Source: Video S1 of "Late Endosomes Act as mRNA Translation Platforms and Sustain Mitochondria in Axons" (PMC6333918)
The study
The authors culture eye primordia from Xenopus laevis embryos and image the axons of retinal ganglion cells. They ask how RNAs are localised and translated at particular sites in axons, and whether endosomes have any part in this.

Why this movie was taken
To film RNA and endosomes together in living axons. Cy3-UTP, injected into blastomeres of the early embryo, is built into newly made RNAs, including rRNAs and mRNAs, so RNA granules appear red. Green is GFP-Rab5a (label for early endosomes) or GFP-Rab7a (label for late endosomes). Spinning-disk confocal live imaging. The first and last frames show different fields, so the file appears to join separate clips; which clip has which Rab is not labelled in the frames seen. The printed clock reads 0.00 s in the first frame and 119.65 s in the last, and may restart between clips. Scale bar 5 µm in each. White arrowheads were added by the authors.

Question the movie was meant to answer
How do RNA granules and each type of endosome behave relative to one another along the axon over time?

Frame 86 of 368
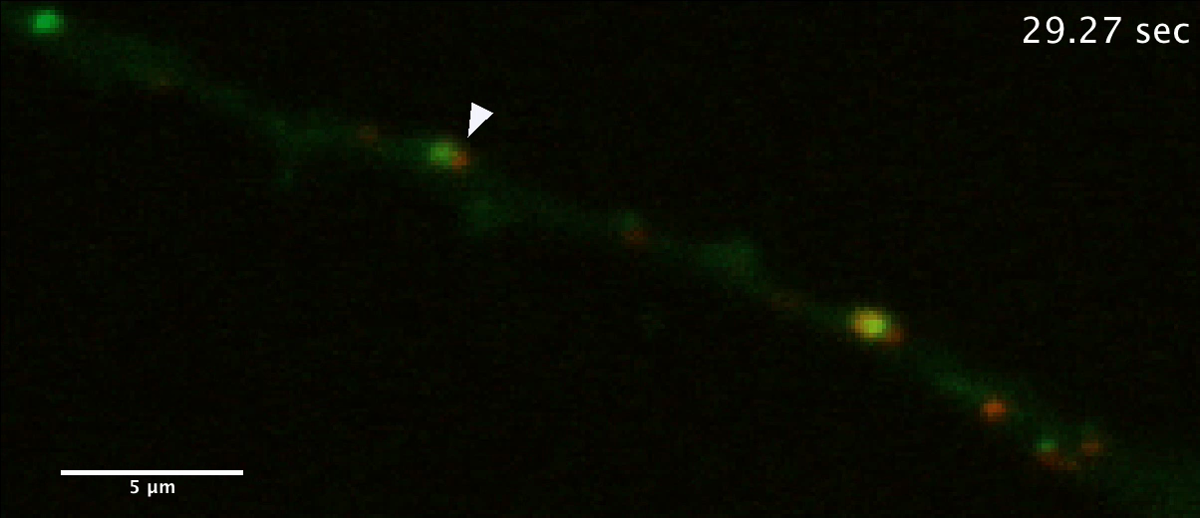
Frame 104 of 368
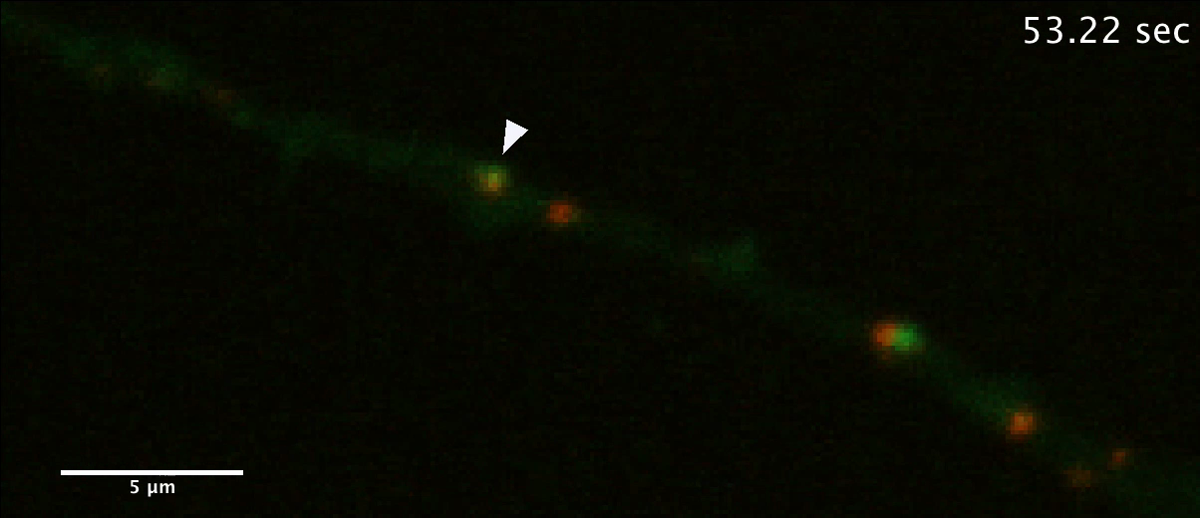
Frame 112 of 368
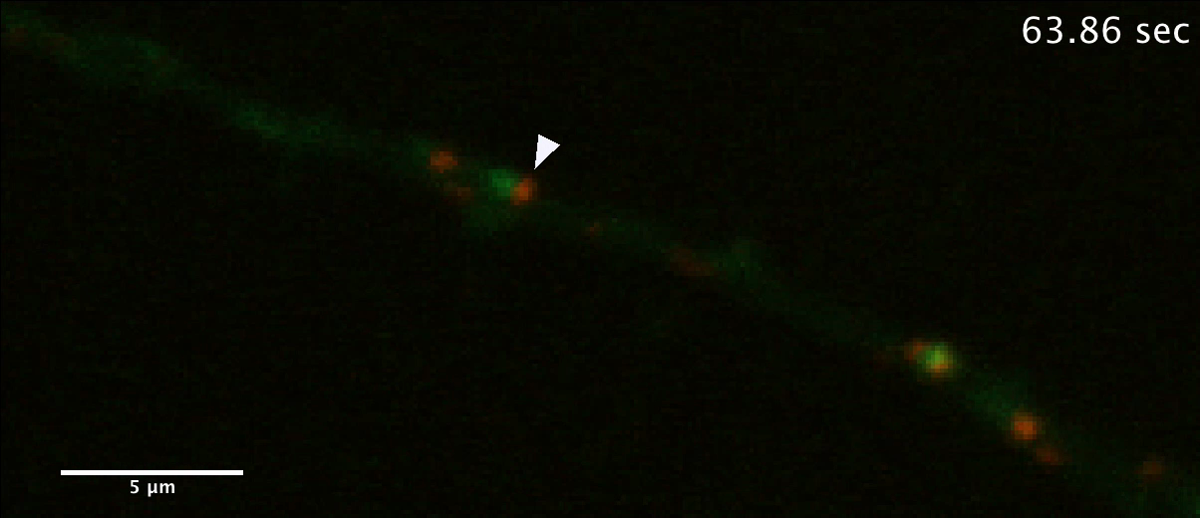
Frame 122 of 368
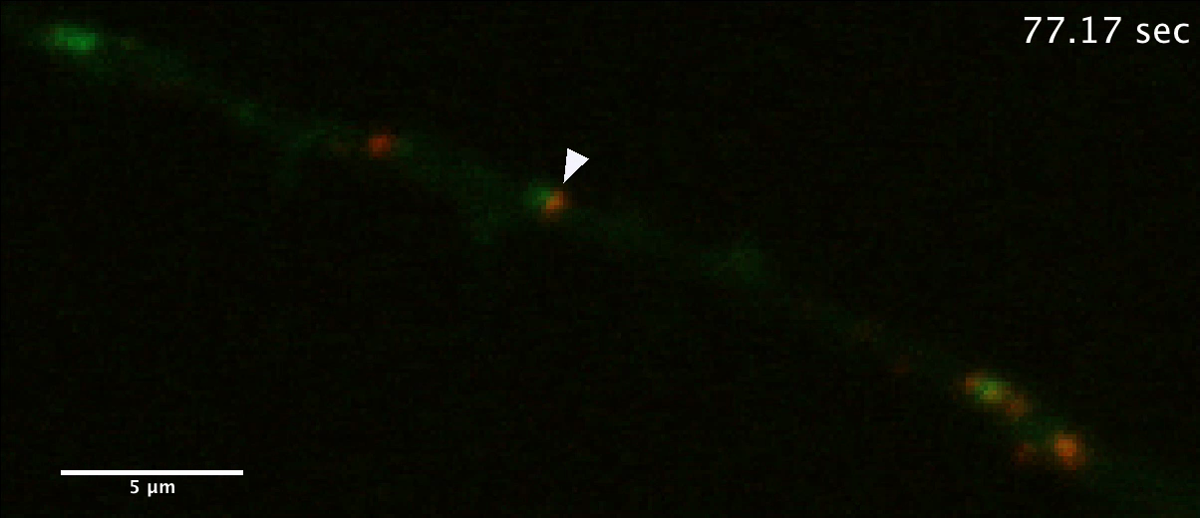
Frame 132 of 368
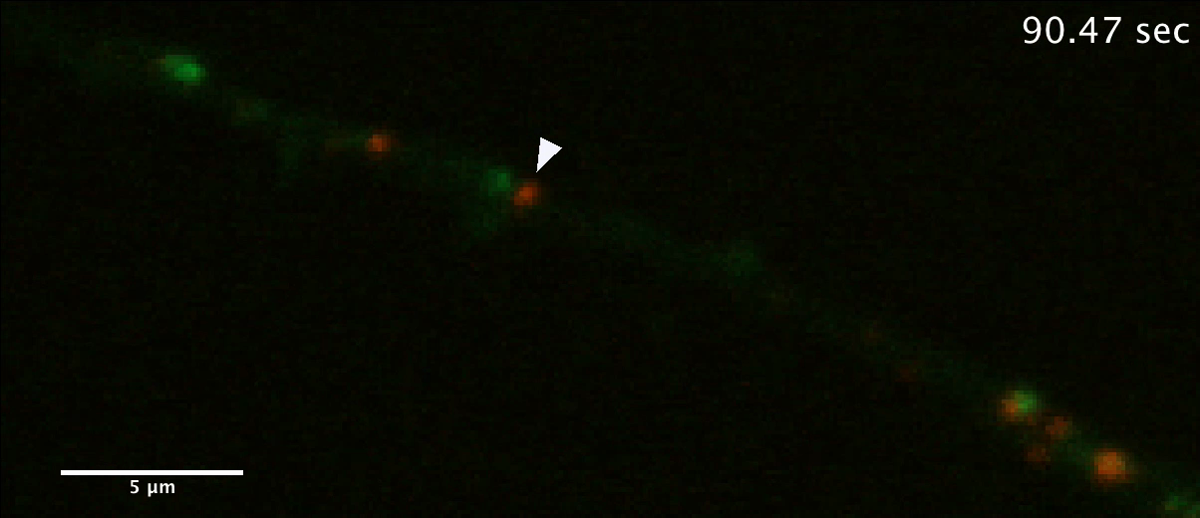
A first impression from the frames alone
Separate RNA cargoes creep together over about 20 µm while the axon's landmarks stay fixed. Seen: from about 35 to 77 s both RNA-bearing endosomes move roughly 3 µm the same way, a mean of about 0.07-0.09 µm/s. The bright RNA granule farther along moves about 2 µm in the same direction. Just before this (21-29 s) both pairs slip back together. The faint Rab5a patch between the pairs and the small side bump near the arrowed pair hardly move, so the whole axon or stage did not drift. Freed RNA runs the opposite way through the same stretch, so bulk fluid flow is an unlikely cause. Near 80-90 s the coupling breaks: the arrowed pair reverses while the others continue. Inference: these cargoes may be attached to a shared sliding element, such as microtubules or axonal ER, with motor steps superimposed. This would make part of the 'shared pauses and runs' a movement of the substrate rather than proof of RNA-endosome tethering. The notes raised drift only as a caveat and did not treat the correlated creep as a phenomenon. Chance co-direction of three cargoes remains possible.

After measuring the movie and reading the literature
Neighbouring axon cargoes creep together, but not rigidly
In one frog axon, three RNA-carrying spots spread over about 17 micrometres creep the same way for about 40 seconds while bumps on part of the axon stay put, but their spacing changes as they go, so they are not rigidly joined; why they move together was not tested.

What could not be tested comes first. There is one Rab5a axon, one 42-s episode, no microtubule, ER or membrane marker, and no motor inhibition. The cause is open.

Seen: two RNA-bearing early endosomes and a bright RNA granule, 3 of 3 named cargoes, creep the same way between 35 and 77 s by 3.1, 4.0 and 2.5 µm, while a patch between them moves 0.1 µm. Stage drift is excluded. RNA leaving one endosome runs the other way, against flow of the axoplasm.

Cargoes on one rigid sliding element should keep their spacing. The two colours of one endosome provide a control: separation SD 0.22-0.23 µm, detrended correlation 0.79-0.80. The three pairs of cargoes give 0.34-0.60 µm and 0.30-0.60; simulated rigid pairs fall at 0.13-0.24 µm and 0.72-0.93. So 3 of 3 pairs are not rigidly linked in this window. A slack link, with motor steps on a sliding substrate, is not excluded.

Whether the agreement exceeds chance is undecided. The shared run gives p 0.05-0.28 by null model, in a window picked by eye. Against independence, the two endosomes agree in three episodes, and circular-shift tests favour both neighbouring pairs. Yet that test also finds strong agreement between the granule and an endosome 25-33 µm away, and strong disagreement with the arrowed one, so it may be too lenient. Smoothed, phase-randomised tests show no significant pair; with 52 time points this is no proof of independence.

Local causes fit several details. The granule skips the earlier slip. The second endosome slips as RNA arrives and advances after RNA leaves, once each. Of two faint RNA spots near the granule, one moves along and one stays near 27 µm, drifting 0.5 µm. The first endosome reverses alone.

One thing was missed: diffuse green beyond 27 µm shifts from about 28 to 32 µm between 37 and 90 s beside the granule. It may be a moving swelling, a large faint Rab5a compartment, or partly optical halo.

The paper reports slow granule motion one granule at a time, and RNA moving independently of ER. Figure S2 and the later figures were not opened. The nearest opened paper shows bulk microtubule advance 12-26 times slower. No other clip showed the effect (0 of 5, by eye), but most cover too little axon. The observation is partly right; the sliding-substrate interpretation is not supported. Interest is low.

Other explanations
1) Shared but slack substrate (sliding microtubules or ER with motor steps on top), about 13%. For: same direction, A-B agreement above; fixed membrane bumps say nothing about microtubules. Against: A-B and B-C separations change by 1.6-1.7 µm and A-C by 1.2; faint RNA at 27 µm stays behind; freed RNA near A moves -0.4 µm from 64 to 74 s while A gains about 0.7. The paper's S1E reports RNA moving independently of ER. A rigid common substrate is excluded for this window.
2) A moving swelling carrying B, C and nearby RNA, about 35% for B/C only (overlaps with the best explanation). For: checks. Against: B closes on C by more than 1 µm; one of two faint spots stays; optical halo of C, or a large faint Rab5a compartment, is not excluded. The brighter endosome B shows no comparable lobe in the bins measured, but no matched RNA-spot control was run.
3) Common signal setting motor direction, about 8%; no data.
4) Bulk flow, about 3%: opposite-moving and left-behind RNA in the same stretch.
5) Stage or whole-axon drift, under 2%: landmarks fixed.
6) Tracking or splice artefact, under 2%: duplicates removed, two colours track alike.

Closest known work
Nearest opened: PMC5544698 (passages). Same: microtubules and docked mitochondria move forward together along chick/Aplysia neurites. Differs: 13-18 µm/h (~0.004-0.005 µm/s), 12-26 times slower than 0.059-0.095 µm/s here; fast microtubule speckles move ~0.1 µm/s but are cited as 2.7-3.6 µm long, too short for a single one to join A to B. Left as new: only a description of one 42-s non-rigid shared run; no mechanism.
PMC13015778 (opened by passages): proposes organelle co-migration with moving microtubules, chiefly nuclei. The first reader's idea in general form.
PMC5132087 (opened by passages): cargo classes move independently in SCG axons; compares carrier identity, not distant correlation.
Abstracts only: PMC3823856, docked mitochondria report forward meshwork movement; PMC8896832, dynein moves microtubules and bulk cargo in fly ovary.

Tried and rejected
First straightening followed the scale bar; redone. Landmark matching near 14.6 µm, and late at 9 µm, failed. Nominal circular-shift significance for AB and BC was lost with smoothed velocities and phase randomisation. The same circular-shift test also gives C versus D, a Rab5a endosome 25-33 µm away, r 0.78-0.81 with p 0.00, while A versus D is -0.54 to -0.69. That is either a distant correlation that my reading does not explain or a sign that this test is too lenient for slow trends; it cannot be settled with ~22 points. Correlations for the faint fourth spot have 5-9 points and mixed signs. Literature searches gave no direct match, weak evidence of absence.

